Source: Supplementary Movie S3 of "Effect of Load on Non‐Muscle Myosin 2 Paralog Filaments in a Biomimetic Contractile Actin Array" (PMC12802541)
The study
The authors rebuild a sarcomere-like actin array from purified proteins, with no cells. Formin is fixed on parallel micropatterned lines 100 µm apart and grows actin filaments from them. Barbed ends stay anchored at the lines, pointed ends extend into the gap, and filaments of opposite polarity overlap there. Filaments of different myosins are then added and compared.

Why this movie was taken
It shows the array after adding pre-formed, phosphorylated filaments of one paralog, non-muscle myosin 2A (NM2A), with ATP and methylcellulose. TIRF microscopy, 30 °C. Magenta is phalloidin-labelled actin; cyan is fluorescent NM2A, where a spot is one myosin filament or a stack of several. Left: both channels merged; right: NM2A alone. The patterned lines run horizontally near the top and bottom. The clock runs from 00:00 to 02:00, most likely hours:minutes (about 2 min per frame), though its unit is not printed. Scale bar 20 µm.

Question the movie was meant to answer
How do the NM2A spots and the actin array behave over time after the myosin is added, and where in the pattern is each found?

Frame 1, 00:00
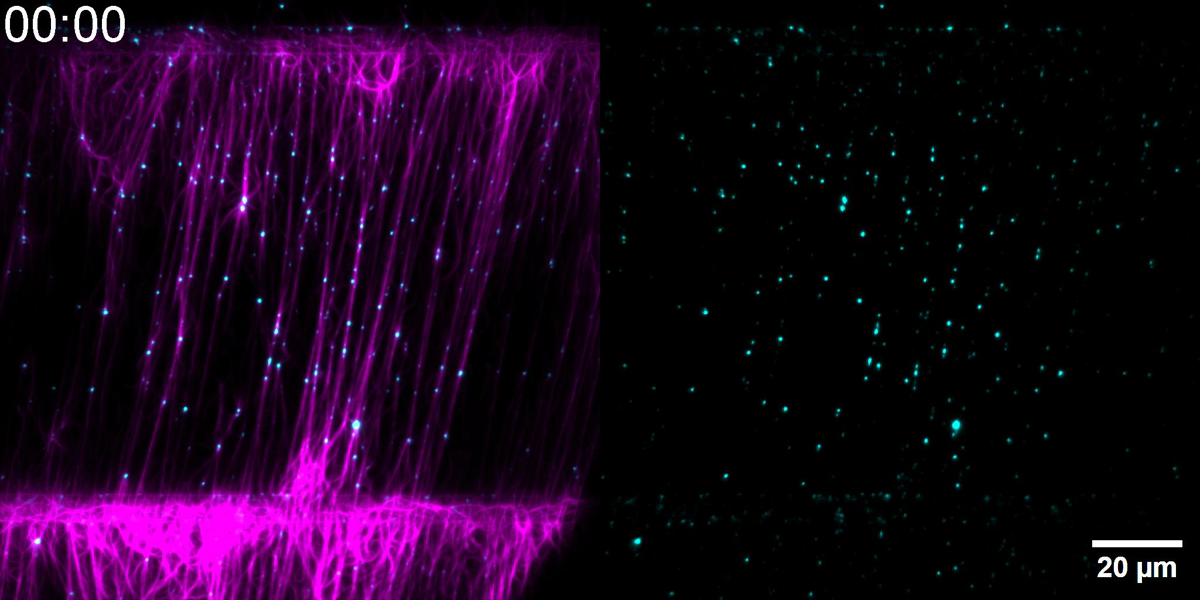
This is a stripped-down sarcomere: formin holds actin barbed ends at the two patterned lines, like Z-discs, while pointed ends extend into the gap and overlap with filaments of opposite polarity. NM2A filaments are bipolar, with motor heads at both ends, and phosphorylation keeps them assembled and active. With ATP, the heads walk toward barbed ends. A filament bound to actin from one line should therefore travel to that line, whereas one gripping both polarities should be pulled both ways, stall and put the array under tension. Methylcellulose crowds actin into bundles and holds it near the glass. The experiment asks where NM2A ends up and whether its pull remodels the actin.

At the start, actin already spans the gap as long, roughly parallel, slightly slanted bundles, densest at the lines. NM2A is dispersed as many small spots, mostly strung along bundles within the gap, with only faint ones at the lines, so it has bound but has not gathered at the barbed ends. A few brighter spots are probably stacks. One in the upper gap sits on a small actin knot with radiating filaments, perhaps early local contraction, though a pre-existing tangle would look the same. One frame cannot show which spots are moving.

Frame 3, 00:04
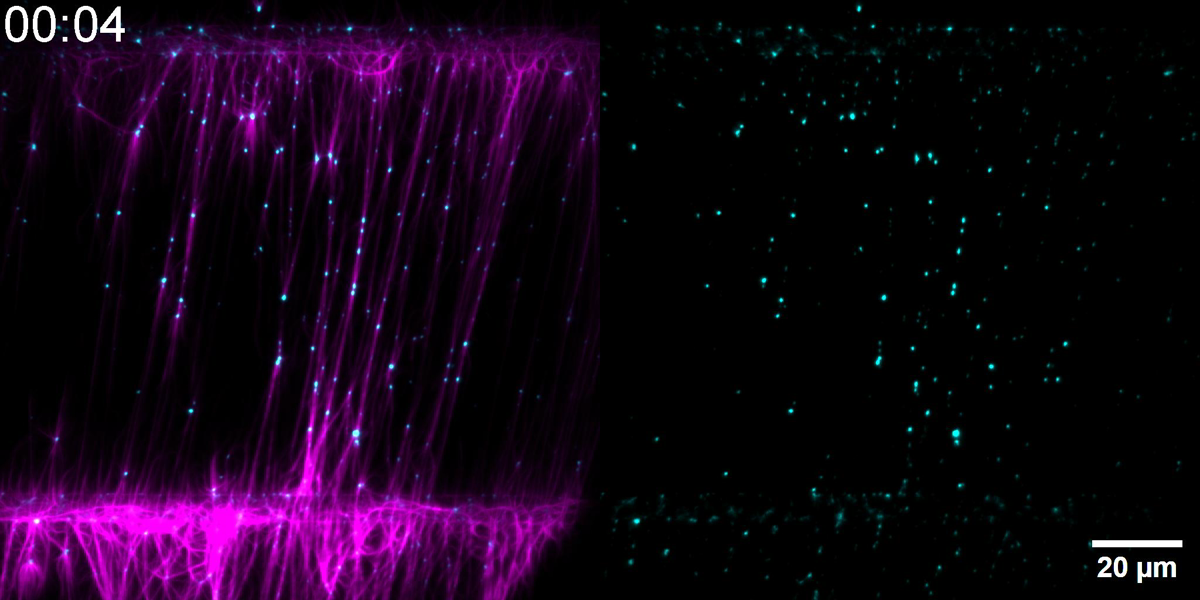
NM2A is now visibly pulling on the actin, and some of it is moving toward the barbed ends. The bright myosin cluster on the upper-gap knot travelled about 19 µm toward the upper line, covering a little more than half of that in the first half of the interval. Actin fans out behind it toward mid-gap, so one set of heads probably walks along line-anchored filaments while the other drags loose or opposite-polarity ones. This makes a passive tangle unlikely.

Meanwhile, the thin actin between the larger bundles has faded, leaving fewer, straighter bundles. That fits zippering and tension, though some loss to photobleaching or filaments lifting out of the TIRF field is possible. NM2A spots in the gap are fewer, probably from merging and departure, while faint NM2A signal has risen along both lines, as expected for arriving filaments. The large cluster near the lower line crept only about 2 µm lineward, and many mid-gap spots remain on taut bundles, probably held by opposing pulls.

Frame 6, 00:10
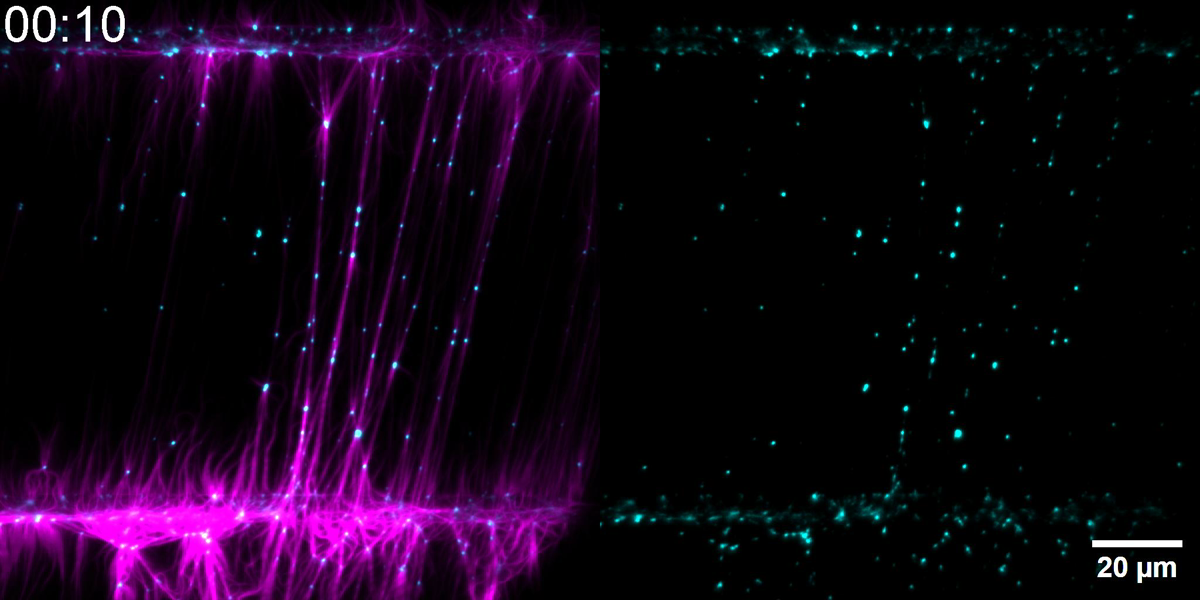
The array is now sorting itself by polarity: where NM2A's pull wins, myosin runs home to a line and the two actin halves come apart. The large upper cluster has finished its trip and merged into the upper line, slowing as it arrived. A group once in mid-gap on the left followed with trailing actin, so those spots were only briefly held. NM2A signal has risen several-fold at both lines, where barbed ends are anchored: in bright patches along the upper line's gap-facing edge, and even more strongly along the lower line, while the gap has lost more than a third of its spots.

The left half of the gap has lost most spanning actin. Filaments at the lower line there now end freely and look wavy, which suggests lost tension; bleaching alone would not bend them.

Several bundles still span the centre, straight and beaded with NM2A, probably under balanced pulls. The big cluster near the lower line has stalled. Two neighbouring upper spots merged and crept about 7 µm lineward, gathering actin into a V above and a taut strand below, as if hauling against load.

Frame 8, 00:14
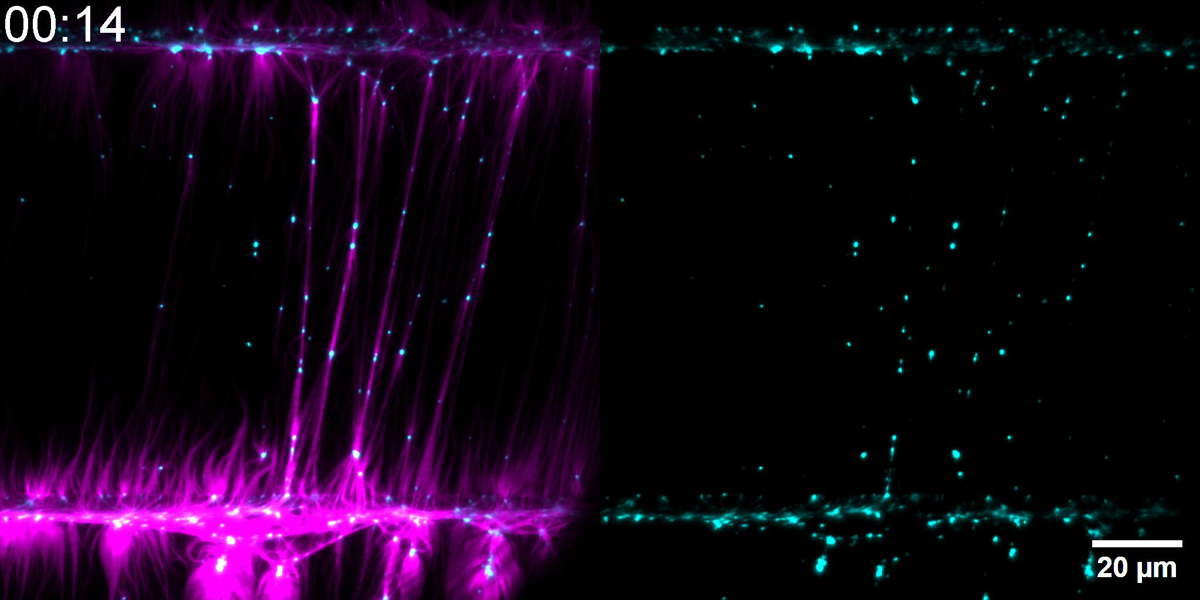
Both polarities are still being reeled in, with each cluster's pace probably set by the load it works against. A NM2A cluster riding wavy, free-ended actin ran about 15 µm to the lower line's brush, as expected where little opposes the heads. The big cluster near that line, called stalled earlier, was only paused: it has advanced about 4–5 µm and still holds a spanning bundle. The V-shaped upper cluster climbed a similar distance, keeping its taut strand stretched toward the lower line.

On one central bundle, two bright spots approached each other, their gap shrinking from about 10 to 5 µm. That suggests mixed polarity within the bundle, or contraction of the actin between them.

Beyond the lower line, in the neighbouring gap, tangled actin has condensed into discrete foci with bright NM2A cores drawn up near the line, probably by the same hauling. Fewer bundles now span the gap, and they remain straight.

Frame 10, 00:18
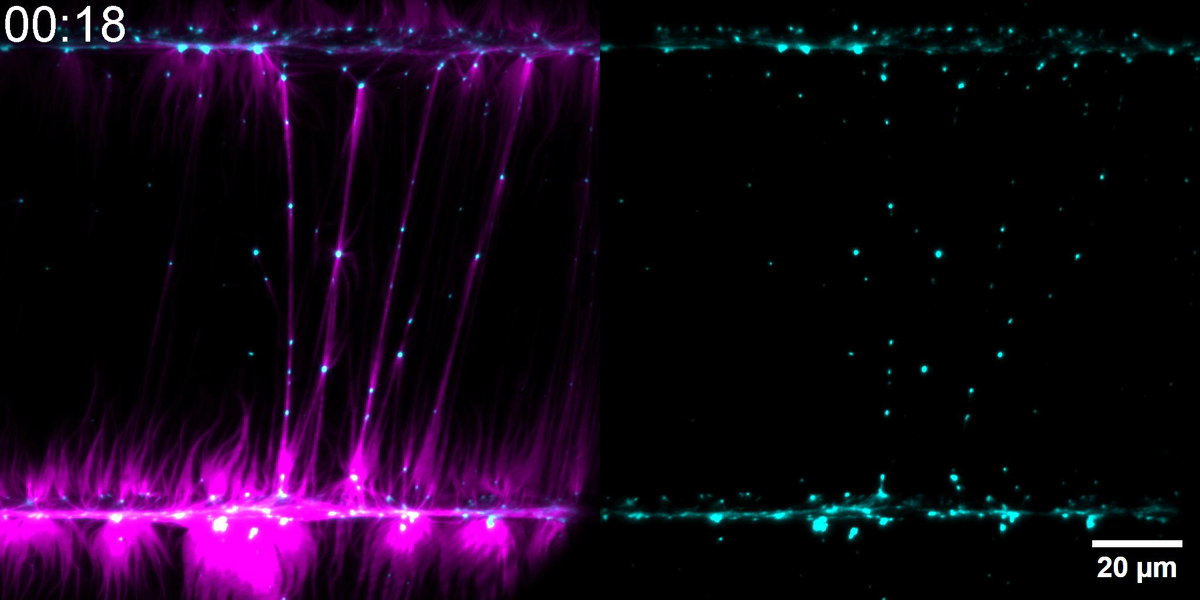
The actin array is condensing into a few myosin-gathered cables while NM2A continues to sort by polarity. The two converging spots on the central bundle fused into one brighter NM2A node with splayed actin around it, then crept about 2 µm toward the lower line, so contraction probably continues locally under near-balanced pulls. Elsewhere NM2A ran steadily about 9 µm, toward the upper line on the right-hand bundle and toward the lower line on the left-hand cable, as expected if each bundle holds a dominant polarity.

The V-shaped cluster climbed, then swung sideways toward its left anchor, probably because the right arm of its V gave way. The big cluster near the lower line advanced another 5 µm, with actin bunching behind it. In the neighbouring gap, foci were hauled about 9–11 µm to the lower line, mostly early, and their actin now trails as brushes.

A few spots remain nearly fixed where no actin is visible, perhaps on unresolved filaments or stuck to the glass.

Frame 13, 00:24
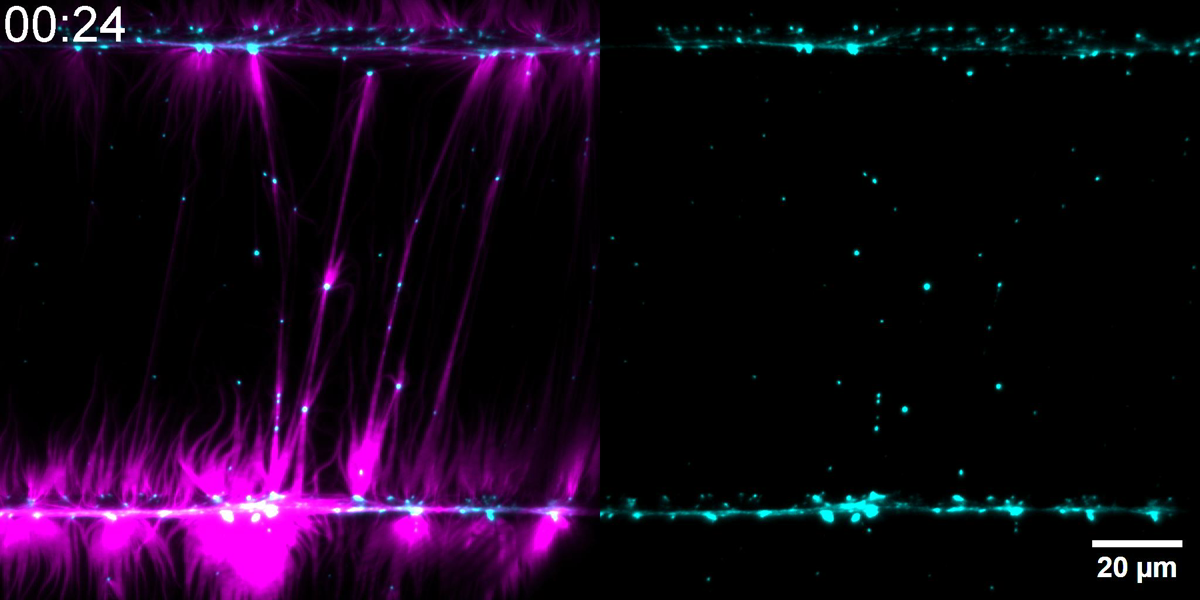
The tug-of-war is tipping on the remaining cables, and NM2A is clearing the gap faster. The fused central node, which I had read as nearly balanced, moved about 8 µm toward the lower line, more than half of that in the last third. The spot ahead of it sped up similarly. Actin gathered into a tuft behind the node, which suggests that opposing filaments slipped free or were being reeled in, lowering its load.

On the next cable, two small clusters ran about 15 µm to the lower brush, where actin heaped up densely. Just above them, two spots fused and towed their own tuft. On the right-hand bundle, spots ran some 18–23 µm the other way, to or toward the upper line.

The V-shaped cluster finished its sideways climb and merged with the left anchor on the upper line by about 00:22. The leftmost cable it had been holding is sorting itself: a spot farther down climbed while the lower ones drew together and descended, and the actin between thinned. The cable still spans the gap. The bright mid-gap spot stayed put, consistent with sticking to glass.

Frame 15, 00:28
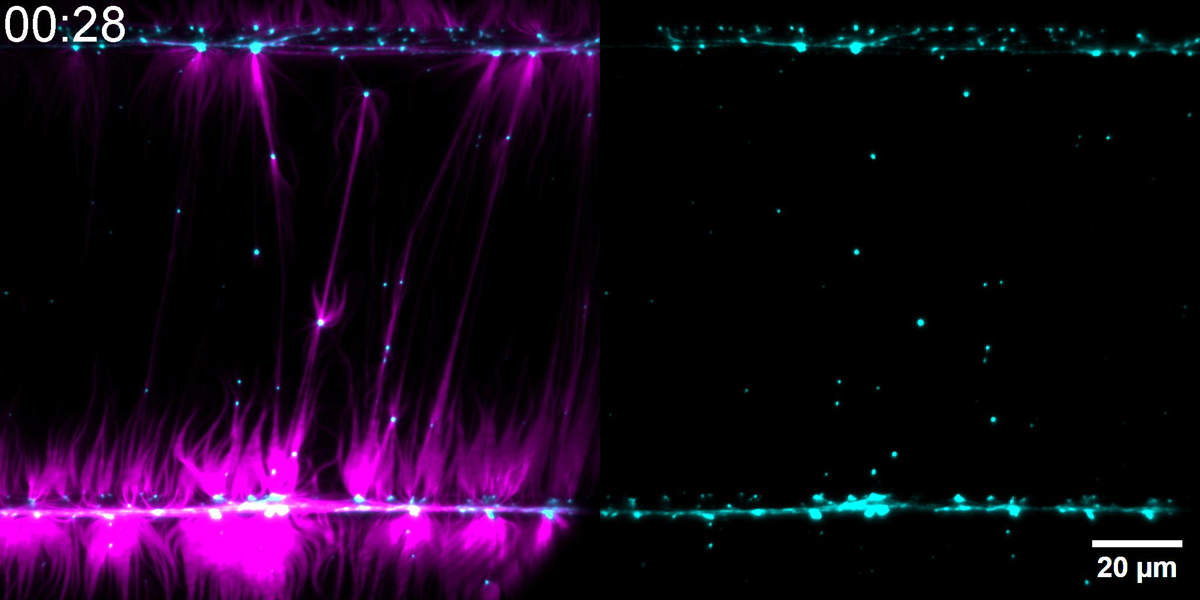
On the central cable the lower line is winning the tug-of-war. The NM2A node advanced another 8 µm toward it, about 5 µm then 3 µm, while the spot ahead ran a steady 10 µm into the brush. The NM2A cluster at the cable's upper end shifted about 5 µm away from the upper line, so much of the node's advance is probably the whole upper cable being dragged along. That end now hangs from two thin, straight actin strands leading to small NM2A spots near the upper line, the right-hand one fading, while other filaments curl back slack. Its anchorage has probably weakened as opposing filaments slipped or broke, which would unload the node. The cable stays straight, as expected if it is still held, though weakly, at its upper end.

On the next cable, spots travelled about 7–14 µm lineward, the rear ones closing on those ahead, which were probably more heavily loaded by towed actin.

The leftmost cable keeps sorting: its upper spot climbed about 6 µm while its lower spots descended 10 µm or more into the brush, leaving only a thin actin strand. NM2A on the right-hand bundle went about 9 µm toward the upper line, so each bundle's spots still follow a local dominant polarity.

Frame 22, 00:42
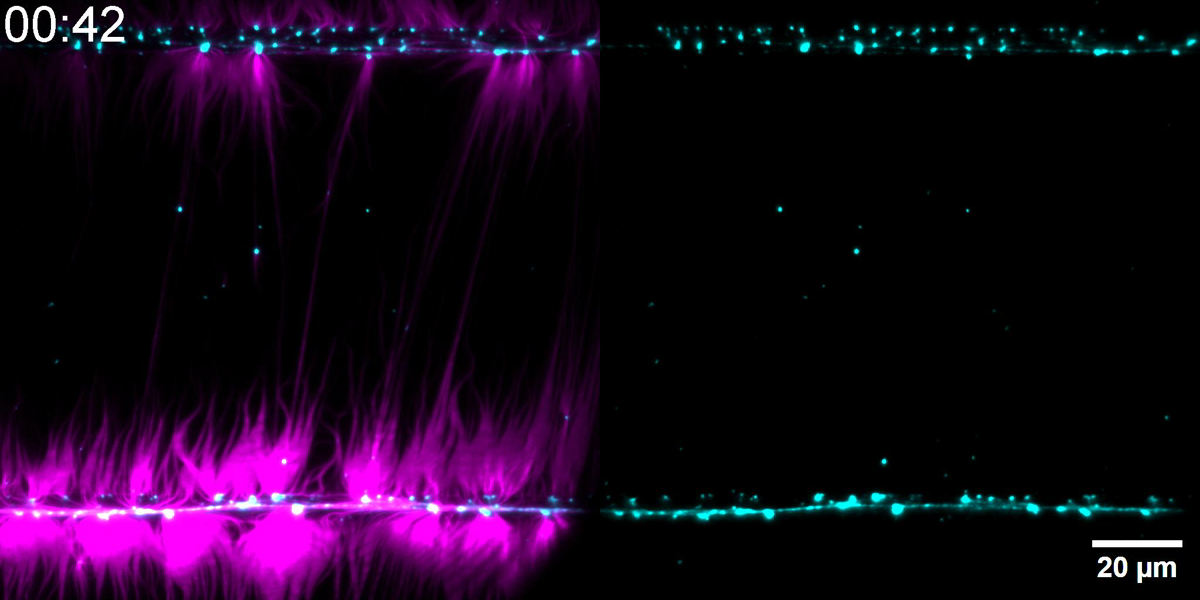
NM2A has nearly finished sorting onto the barbed-end lines, leaving thin, myosin-poor actin strands across the gap. The central node ran about 32 µm into the lower brush, unevenly: about 2 µm in the first 2 min, 6 in the next, 4–6 while crossing, then about 4 among dense actin. Its towed tuft merged into the brush, a sign of relieved load followed by crowding.

The node's jump came as the cable's upper NM2A cluster turned around. That cluster climbed along its remaining thin tether, closed on the small spot holding it just below the upper line by about 00:32, and then edged the rest of the way home. Its heads probably kept hold of upper-line filaments throughout, so the cable's two halves slid apart. The leftmost cable's upper spot also ran home to the upper line, while spots on the next cable entered the lower brush.

On a thin bundle farther left, one spot descended about 8 µm, merged with another, then climbed back a similar distance, so both polarities persist there. The fixed mid-gap spot sits on a taut filament from the upper line, and the actin wisp beyond it grew from about 3 to 6 µm. Heads stuck to glass would feed a filament past them pointed end first, so this spot is probably active but immobilised.

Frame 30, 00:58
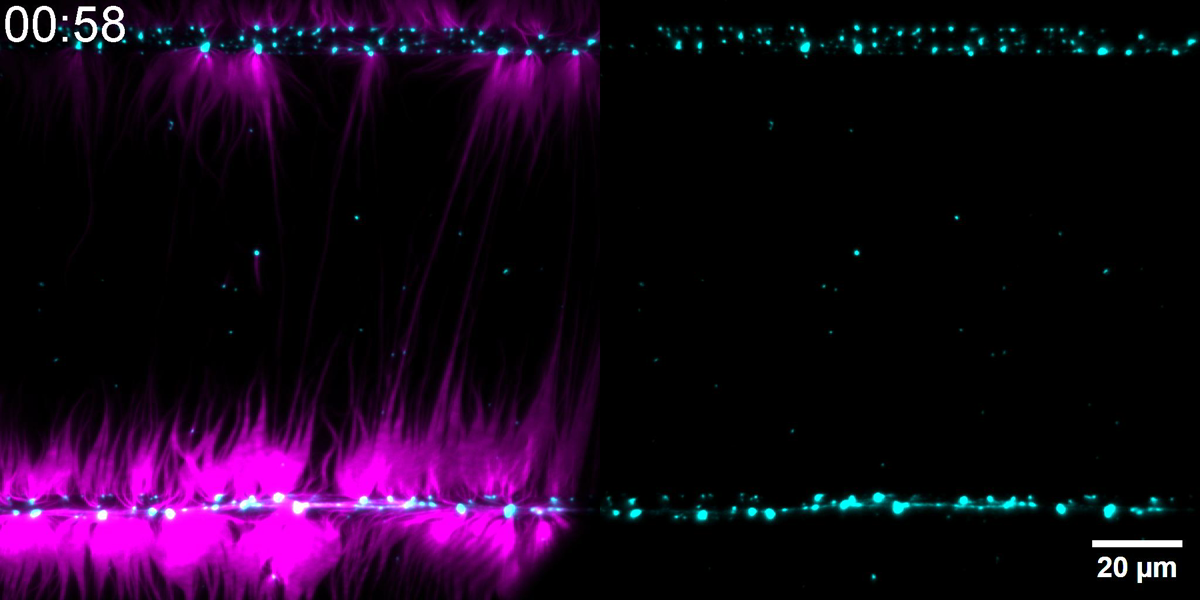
NM2A is finishing its sorting, and the main activity is shifting from crossing the gap to clustering at the lines. The spot that had reversed on the thin left bundle ran all the way home to the upper line, about 36 µm, starting near 3 µm in 2 min and reaching about 6. Its bundle then lost its visible span, and slack filaments curl below the upper line, so the motors and their opposing filaments have probably parted. The central node entered the lower line early.

A taut actin link also gave way. A small spot had settled on the filament joining the fixed mid-gap spot to the upper line. At about 00:50 it jumped about 7 µm upward, then 5 µm more, and no actin remained between it and the fixed spot. It went on climbing, over 20 µm in all, near the end of the shortened filament. Severing, or release at the fixed spot with retraction, would fit. The fixed spot kept its wisp, which stopped lengthening at about 8–9 µm.

Along the lower line, NM2A coalesced into fewer, rounder clusters; two on the right slid 5–6 µm sideways, probably on actin running along the line.

Faint new spots keep appearing in the gap, perhaps rebinding from solution, and some move lineward. The right-hand strands still span the gap, carrying only a few dim spots.

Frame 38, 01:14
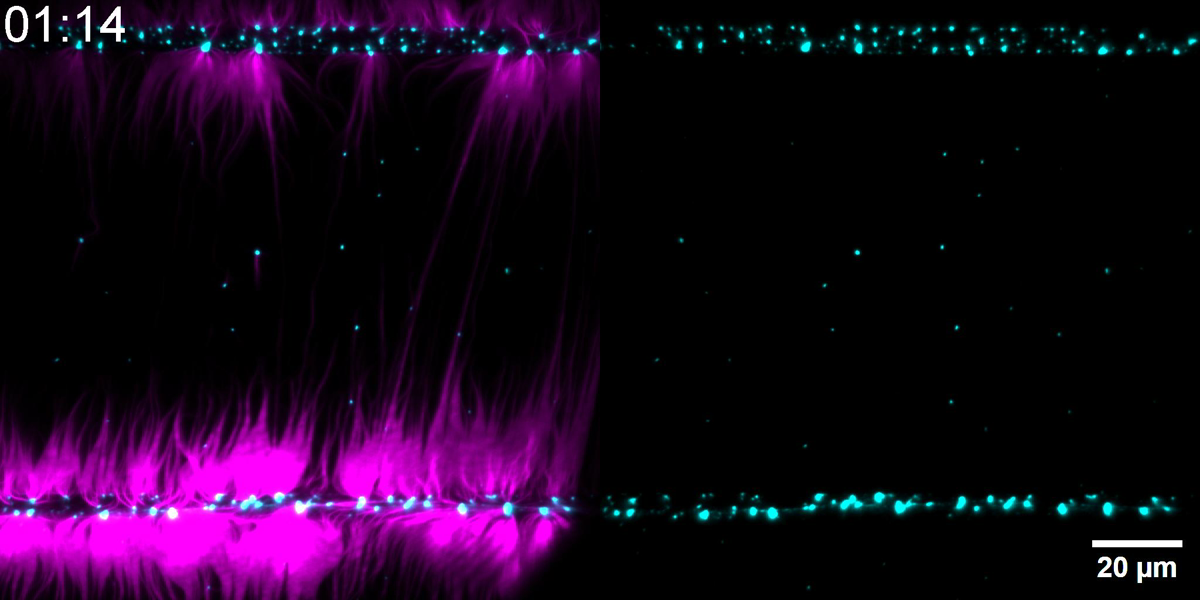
Bulk contraction is over, but single NM2A filaments still walk to both lines, while the clusters already there barely move. At the right-hand strands, one spot descended about 19 µm along a strand and a neighbour ran 23 µm into the lower brush in 8 min, at up to nearly 9 µm per 2 min. Another climbed about 30 µm toward the upper line over the whole interval. Tracks of both polarities therefore remain, and these motors probably face little load. In the neighbouring gap, a bright spot approached the lower line at a steady 2 µm or so per 2 min until it was lost near the line.

Other runs were slow or interrupted. On the left, a spot sat nearly still, then climbed about 7 µm within 4 min along the slack end of an upper-line filament, which suggests it had just caught that filament. Near mid-gap, one spot climbed about 14 µm in stages, while a neighbour rose and fell only 2–3 µm, probably on sparse filaments of both polarities.

Along the lower line, the continuous NM2A-actin streak broke into separate clusters, probably as motors gathered actin running along the line. The right-hand strands still span, while thinner ones to their left have faded. Actin near the lines did not dim meanwhile, so rupture or lifting out of the TIRF field is likelier than general bleaching.

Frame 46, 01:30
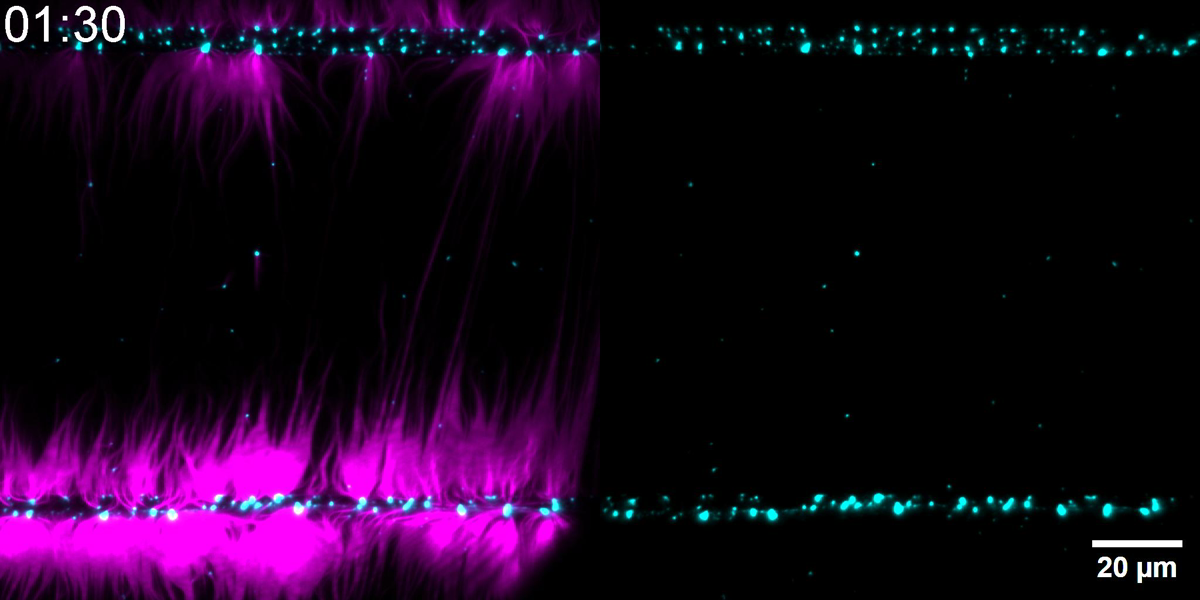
Sorting continues filament by filament: the remaining NM2A still walks to whichever line anchors its track, while the line clusters barely move.

In mid-gap, one spot ran about 35 µm to the lower line, speeding up from about 3–4 to 6.5 µm per 2 min. It closed on a slower spot ahead, from about 16 to just over 1 µm, before only one remained visible, so they almost certainly merged; the joined spot then went on at about 2–3 µm per 2 min inside the dense brush. A nearby spot climbed a similar distance to the upper line, so both polarities still reach mid-gap.

The right-hand strands still carry traffic: two small spots descended about 20 µm along them. One was fairly steady; the other sped up from about 1 to 4 µm per 2 min, perhaps after shedding an opposing filament. Earlier spots there went both ways, so these strands probably retain both polarities. They still span, with no overall loss of actin at mid-gap, so these few motors cause no obvious contraction.

On the left slack filament, a spot crept, then climbed about 6 µm within 4 min.

